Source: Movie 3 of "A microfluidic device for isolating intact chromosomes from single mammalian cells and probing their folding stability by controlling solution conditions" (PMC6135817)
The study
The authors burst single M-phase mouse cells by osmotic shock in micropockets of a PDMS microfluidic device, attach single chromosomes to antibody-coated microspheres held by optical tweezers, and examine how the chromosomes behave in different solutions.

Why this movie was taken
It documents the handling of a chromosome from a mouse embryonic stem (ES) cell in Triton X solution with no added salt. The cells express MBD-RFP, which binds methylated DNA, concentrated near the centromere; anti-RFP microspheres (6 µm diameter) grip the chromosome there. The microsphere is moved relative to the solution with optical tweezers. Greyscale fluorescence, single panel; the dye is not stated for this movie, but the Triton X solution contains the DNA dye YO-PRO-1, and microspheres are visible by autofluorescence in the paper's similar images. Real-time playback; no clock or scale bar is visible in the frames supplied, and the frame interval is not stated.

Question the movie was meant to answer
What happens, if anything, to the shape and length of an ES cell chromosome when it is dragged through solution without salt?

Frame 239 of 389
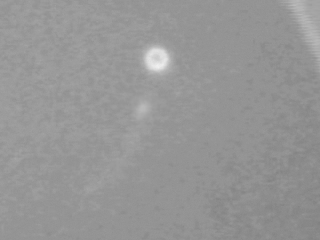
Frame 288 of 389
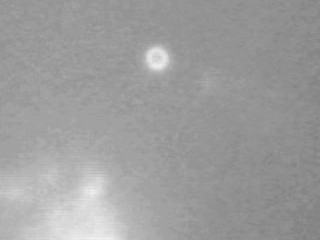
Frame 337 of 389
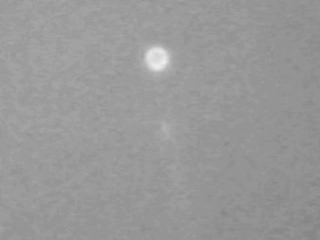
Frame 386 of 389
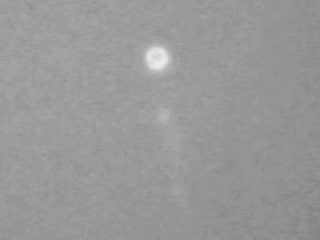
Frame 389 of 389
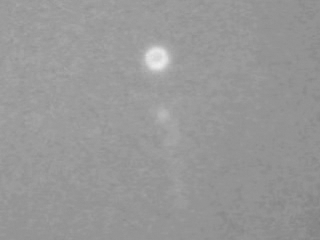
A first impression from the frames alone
Late length changes sit mostly in the nearly invisible strand beside the grip, while the tail stays almost constant. I estimated the two segments separately from the sheets. The sphere-to-knot gap goes from about 1.3 sphere diameters (frame 200) to 1.7 (239), 3.1 (311) and about 1.9 (389). The knot-to-tip tail is already about 3.4 at frame 200 and then stays near 3.5-4.5. The tail therefore yields first (frames 169-200) and nearly saturates, and the strand then supplies most of the later extension and most of the late recoil. This qualifies my note 11, which said the shortening probably involves most of the fibre. From established mechanics, tension in a tethered fibre in flow is highest at the grip and falls to zero at the free end, so a late, large response beside the grip needs a strand that was initially protected. My inference is that the chromosome is two springs in series, a soft, quickly extended arm and a separate pericentromeric strand that pays out later. The tail tip is faint and approaches the field edge in frames 300-366, so its length there is a lower limit.

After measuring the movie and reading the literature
Strand at the grip keeps most late stretch
In the one mouse stem-cell chromosome filmed being dragged without salt, the faint strand beside the bead became longer with successive pulls while the rest ended near its earlier length, although that rest also shortened in at least one recoil, so it was not constant.

Limits first. This is one chromosome in one movie. The tests that would settle the two-spring idea, calibrated force, several chromosomes and a field large enough to hold the tail tip at the largest pull, cannot be run. Two ways of finding the tail tip also disagree on how much the tail recoils.

The first reader proposed that late length changes sit mainly in the dim strand between bead and knot, while the tail hardly changes. The strand behaves as described: bead-to-knot distance is 43 px at frame 204, 35 at 224, about 50 at 240, 43 at 250, 63 at 274, 57 at 286, 86 at 312 and 57 at the end, with a final exponential recoil of about 29 frames.

The tail is less clear. A ridge trace gives 71-116 px and shows it shortening by at least as large a fraction as the strand in two of three measurable recoils. A fixed wedge gives 86-118 px and shows that in none of three. Both show the tail shortening in the first recoil, by 34% or 12%, so it is not strictly constant. In the last recoil the loss is between about 4% and 15%. During the biggest pull the tail is faint and its tip near or beyond the frame, so its constancy there is unknown.

What both methods agree on is the net late change. Between frames 247-252 and the end, the strand, measured from the bead surface, goes from 30 to 45 px at low load, while the tail goes from 105 to 98 or from 110 to 106 px. This supports part of the reader's claim.

The proposed sequence is not supported. The strand lengthens from frame 170, and the tail is hidden in cell glare before about frame 190. Tension in a dragged tethered fibre is greatest at the grip (established mechanics), so a lasting stretch there needs no protected strand. Paying out from the knot or slip at the grip would look similar; bleaching prevents a test.

With 100 mM KCl no such strand forms. The paper reports the overall 5-6-fold stretch to about 40 µm, and its Fig S4a shows a grip-side strand growing late in a fibroblast chromosome at high salt. Stiffness differences along human chromosomes, with soft centromeres, are published. What remains is a single salt-free time course: modest, and of a known kind.

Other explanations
1. Two distinct springs, soft arm first and a protected pericentromeric strand paid out later (the reader's view): about 20%. For: late net gain in the gap; tail near its measured maximum by 241-245. Against: the gap already more than doubles between frames 170 and 204. The order 'tail first' is untestable because cell glare hides the tail until about frame 190, while the cloud moves at up to 5.4 px/frame.

2. Unspooling from the knot or partial release at the grip: about 15%. For: low-load gap rises in steps (22.5, 30, 44 px), then holds at 44.6 after the biggest pull. Against: most of the peak extension recoils exponentially. Knot flux falls ~37% but tail flux falls 7-34% depending on band width, so bleaching is not excluded.

3. Truncation, faintness, tilt or focus hiding tail changes: certainly matters at 298-338, and limits any statement about the peak. Sphere flux and knot width are steady but knot flux drops.

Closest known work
PMC6135817 (source, opened): nearest picture, Fig S4a. Left as new: a frame-by-frame time course with recoil in the salt-free ES case, for one chromosome.

PMC13658011 (opened by keyword): nearest result. Human chromosomes vary up to 100-fold in local stiffness and centromeres are almost an order of magnitude softer than the whole. Same: unequal segments in series, soft centromere. Differs: human, forces of 50 pN and above, super-resolution, calibrated force.

PMC9117150 (opened by keyword): serial heterogeneous elements stiffening in sequence; dense regions extend less. Already contains the springs-in-series model.

Other searches gave nothing closer.

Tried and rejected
My first conclusion, that the tail recoils by as large a fraction as the gap, was withdrawn after the wedge estimator disagreed. A first ridge trace mislabelled field edges and followed the cell cloud before frame 199; replaced by a check with placebo tracks and bootstraps. The density proxy was tested with a path-free band and is not used as proof. Stage speed is measurable only with cloud or wall in view, never during the largest pull, so spring constants cannot be fitted. The first flow script failed. Fluorescence conservation cannot separate paying-out from bleaching.

